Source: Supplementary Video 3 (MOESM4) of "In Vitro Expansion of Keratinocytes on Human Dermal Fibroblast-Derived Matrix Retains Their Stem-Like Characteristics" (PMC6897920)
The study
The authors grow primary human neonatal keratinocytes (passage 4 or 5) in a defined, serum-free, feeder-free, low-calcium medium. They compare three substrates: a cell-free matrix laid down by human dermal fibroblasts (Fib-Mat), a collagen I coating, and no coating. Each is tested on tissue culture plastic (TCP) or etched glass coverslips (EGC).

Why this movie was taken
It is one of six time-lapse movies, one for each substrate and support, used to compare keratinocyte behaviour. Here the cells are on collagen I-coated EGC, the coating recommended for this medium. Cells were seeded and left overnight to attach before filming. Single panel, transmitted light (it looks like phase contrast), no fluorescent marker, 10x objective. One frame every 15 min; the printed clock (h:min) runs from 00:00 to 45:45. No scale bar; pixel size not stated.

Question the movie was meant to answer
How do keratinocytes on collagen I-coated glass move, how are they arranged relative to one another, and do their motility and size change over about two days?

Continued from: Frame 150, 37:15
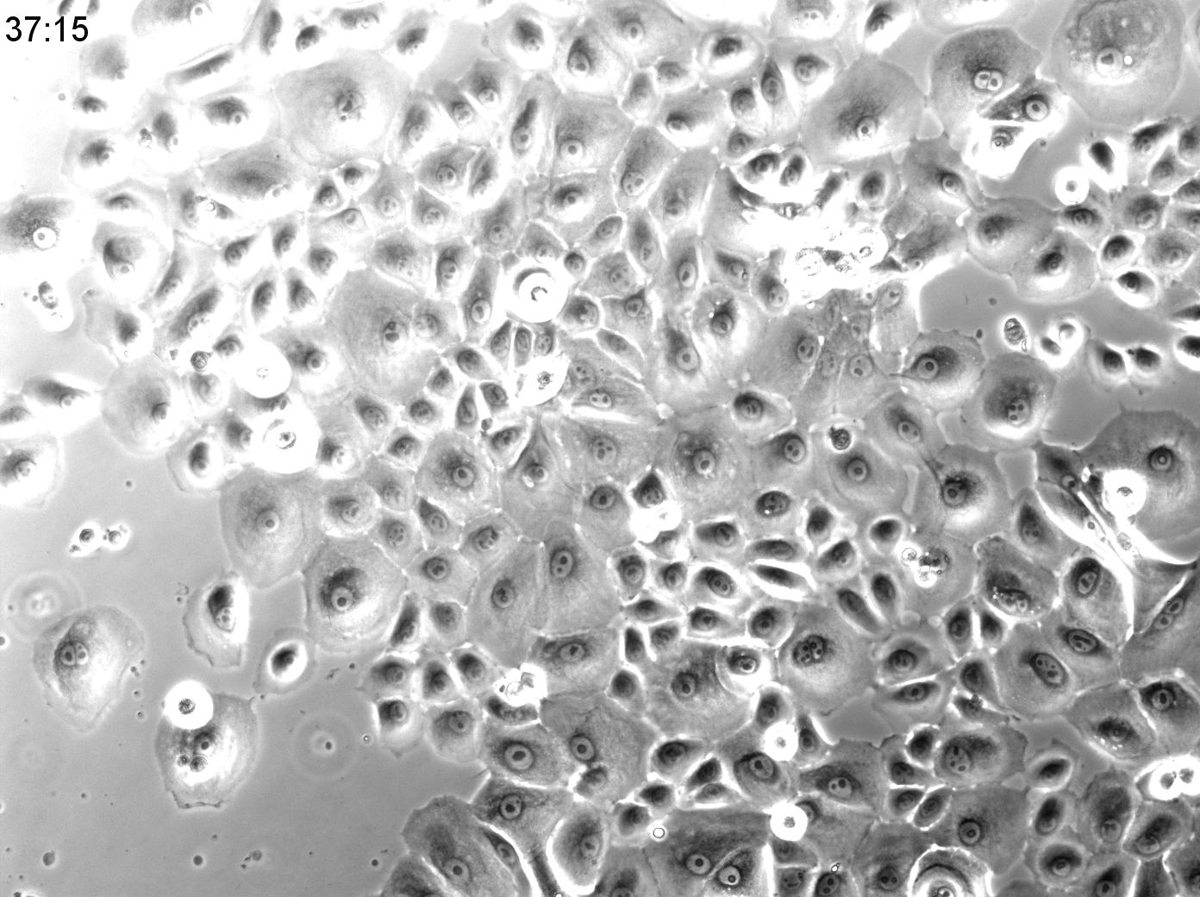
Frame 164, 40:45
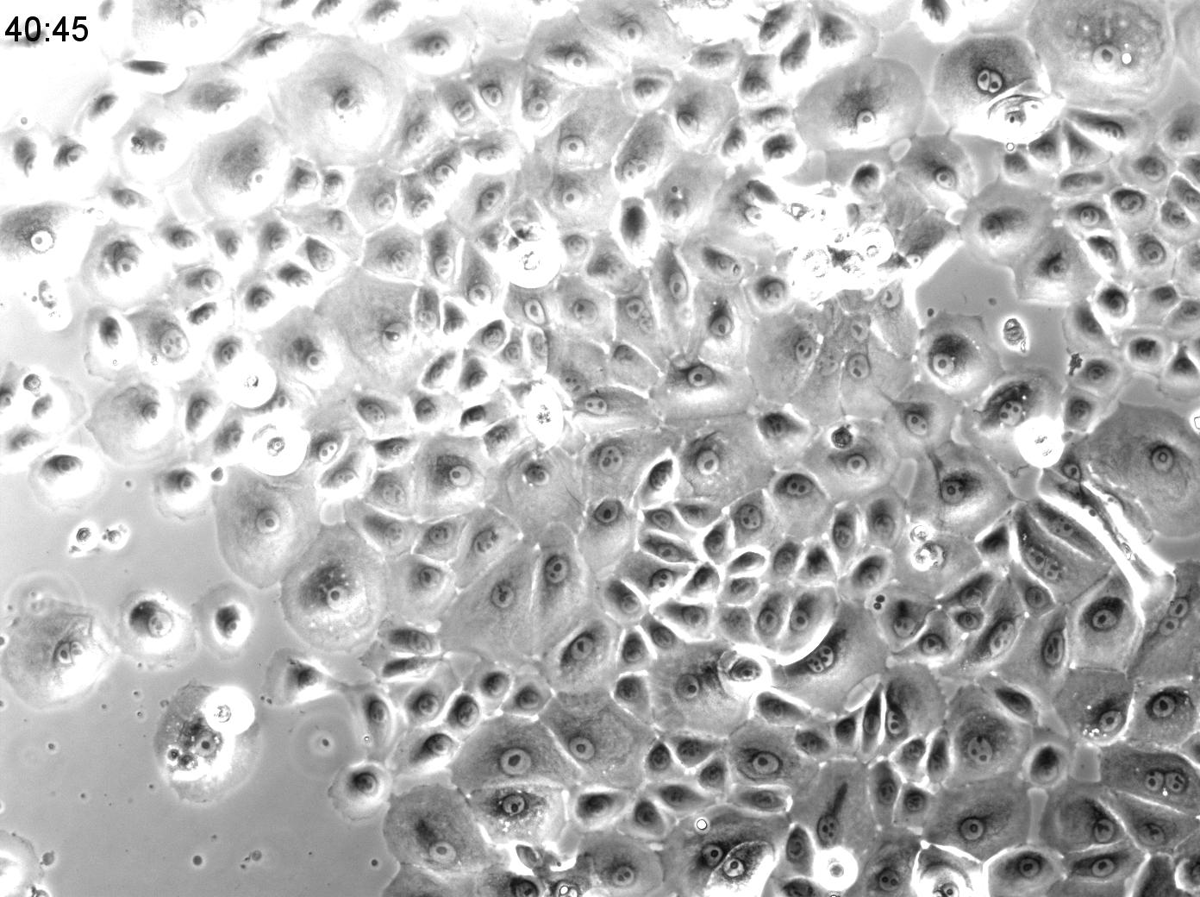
The keratinocytes have largely used up the open glass within the colony, so crawling increasingly becomes shuffling among neighbours. The inlet's last sizeable pockets shrink to slits. Beyond the bridge, small cells crowd along the colony's edge, narrowing the glass there to a pocket; a round cell there at 37:15 is a doublet at 37:30 and small cells by 37:45.

In the small-cell patch, a cell round at 37:30 is a doublet at 37:45 and spread cells follow by 38:30. The crowd then presses a curved front against a large neighbour with more than one nucleus, which yields space, so size seems shaped by crowding and division.

The doublet near the field's edge needs refining: by 38:15 its two nuclei lie side by side within one outline, parted only by a bright cleft on one side. That cleft shrinks to a spot by 40:45 while the outline stays single. Cytokinesis probably failed, giving a binucleate cell. In human epidermis, some early differentiating keratinocytes are thought to become binucleate after a mitosis that does not finish (PMC3004957), though the movie carries no differentiation marker.

The round cell riding on the bridge's taut, stretched cells shifts to a neighbour without dividing. At the lower-left margin, where space remains, two singles move away from the colony and others push out behind them.

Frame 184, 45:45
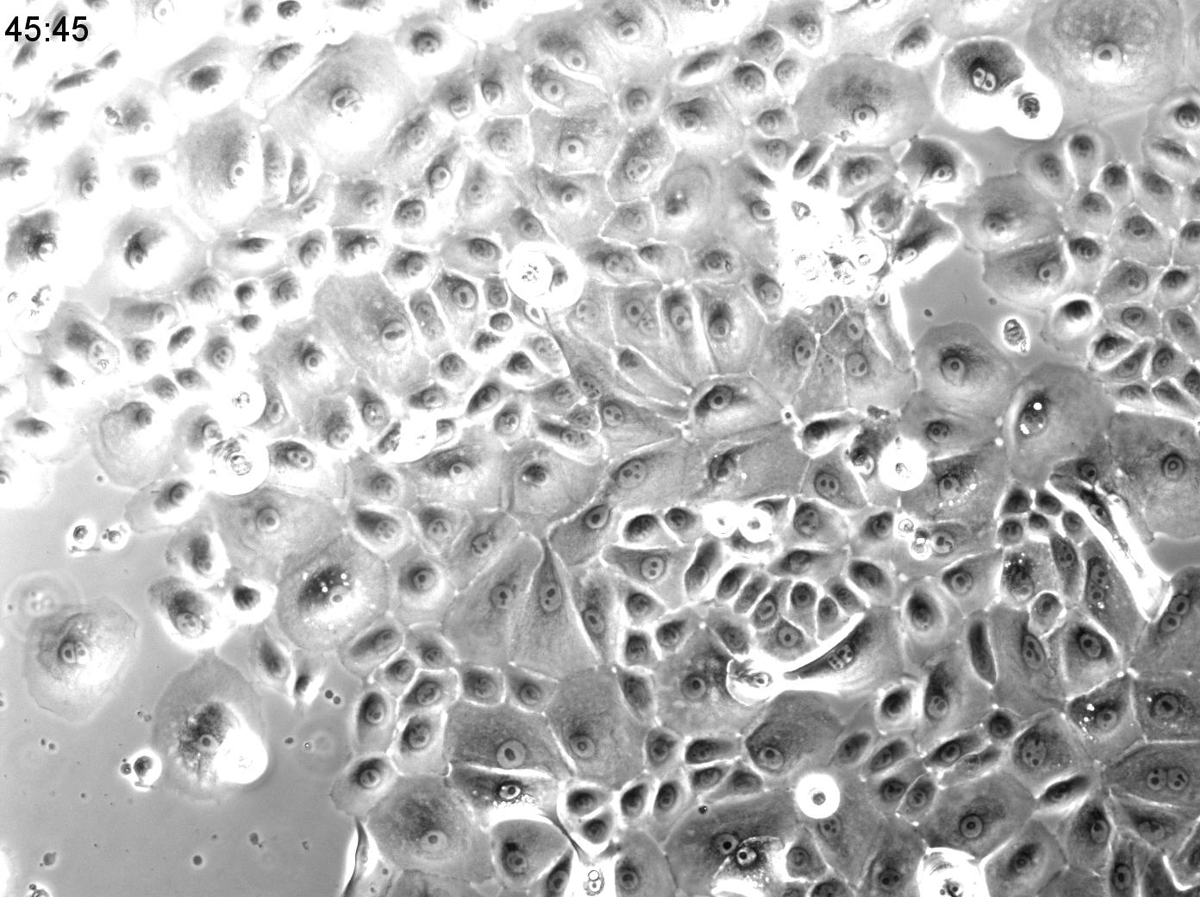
The keratinocytes end as a crowded, nearly continuous colony in which division still adds small cells and crawling is mostly local shuffling: the median cell now moves about 0.15 of the spacing between neighbouring nuclei in an hour. Rounded cells beside the taut, stretched cells of the right-hand bridge at 44:45 to 45:00 give way to a cluster of small cells by 45:45. In the small-cell patch, one cell is round at 44:00 and a pair by 44:30, and another doublet is present at 45:45. That patch stays tight against its large neighbour with more than one nucleus, whose contact edge is drawn out and bright, suggesting pressure from crowding or tension in the large cell. In the upper central colony, elongated cells converge on one point, consistent with tension carried through their contacts.

Motility persists where glass remains. At the lower left, a cell breaks its last contact with the colony, rounds by 41:30 and divides at 41:45, its daughters still joined by a thin strand at 42:15. They come to lie among the two earlier singles and cells extending from the colony, while a crescent cell moves near the lower margin. A round cell shifts across its neighbours without dividing. The two-nucleus cell near the field's edge stays undivided, strengthening the case for failed cytokinesis.

Over two days, gathering and proliferation filled most of the glass without making cell size uniform: small cells coexist with large, flat ones, and bright seams still suggest incomplete sealing.

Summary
Human keratinocytes on collagen I-coated glass turn scattered groups into a nearly continuous colony by crawling, adhering reversibly and dividing. Lamellipodia probably pull through collagen-binding integrins, while weak low-calcium contacts let neighbours join, stretch and part. At 00:00, loose clusters, chains and singles cover about two fifths of the glass. Small cells gather into a compact colony by about 03:00, and groups form a branching network by 11:00–12:15. Links still tear, as when the left flank breaks near 15:00, but others re-form, and the colony is joined to the right-hand group by 19:30. Division adds small cells from the first hours: a cell crawling on open glass rounds at 03:30 and is a doublet at 04:00, a migrating crescent does the same at 13:30–14:00, and daughters resume crawling within about an hour. Small cells stream into the inlet from about 32:00, leaving only pockets by 37:15. By 45:45 cells cover almost nine tenths of the field and most movement is local shuffling, although open glass remains at the lower left and in a pocket on the right.

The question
Largely answered for this field. Keratinocytes crawl individually and in loose, short-lived groups, often over several body lengths, and trade neighbours. They go from clusters and singles (00:00) to a network (12:15), a larger colony (19:45) and a crowded, nearly continuous layer (30:30, 45:45), with bright seams suggesting incomplete sealing. Motility falls about fivefold: the median cell moves about 0.8 of the spacing between neighbouring nuclei per hour in the first six hours, 0.3 at 18–24 h and 0.15 after 40 h. Most of the fall comes before 24 h, while a quarter of the glass is still open, and among cells with up to eight near neighbours it occurs at each local density, so loss of free space is not the whole cause. Automated linking misses the fastest early steps, so the fall may be larger. Average spread area per detected nucleus rises only about 12%, while small cells persist beside very large, flat ones, so size does not become uniform. In the uncoated-glass movie, cells stay in small separate islands, but they also start sparser, so the contribution of collagen I remains unproven.

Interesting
1. Small cells stay packed beside a large neighbour with more than one nucleus (30:30, 45:45). The patch could be a proliferative clone beside differentiating or senescent cells, or crowding could produce the contrast. The pattern is clear, the cause uncertain. Lineage tracking with EdU, p63, involucrin and p16 staining would test it.

2. A large, spread cell near the field's edge rounds at 36:45 and forms a doublet at 37:15, but by 38:15 its two nuclei share one outline; the cleft regresses and the cell is still undivided at 45:45. Failed cytokinesis could make some large cells polyploid, as reported for differentiating human keratinocytes (PMC3004957). Confidence is fairly high that this division failed, low that it is a general route. Membrane and histone reporters with DNA-content and keratin 10 measurement would test it.

3. The small cell at the inlet's upper lip touches the large cell and later lies back on open glass (29:30–30:30); during 33:45–37:15 the large cell itself draws back as small cells stream in. Contact inhibition of locomotion might set who yields, but confidence is low. Sparse two-cell collisions with Rac and Rho reporters, plus E-cadherin or Eph blockade, could test this against simple loss of grip.

4. Cells slow long before the glass fills. One possibility is that they cover the collagen with their own laminin-332 matrix, which in other work strengthened keratinocyte adhesion and suppressed migration (PMC3341393); medium depletion or a growing share of slow, large cells could also explain it. Laminin-332 staining over time, α3 integrin blockade and a medium change at 12 h would separate these.

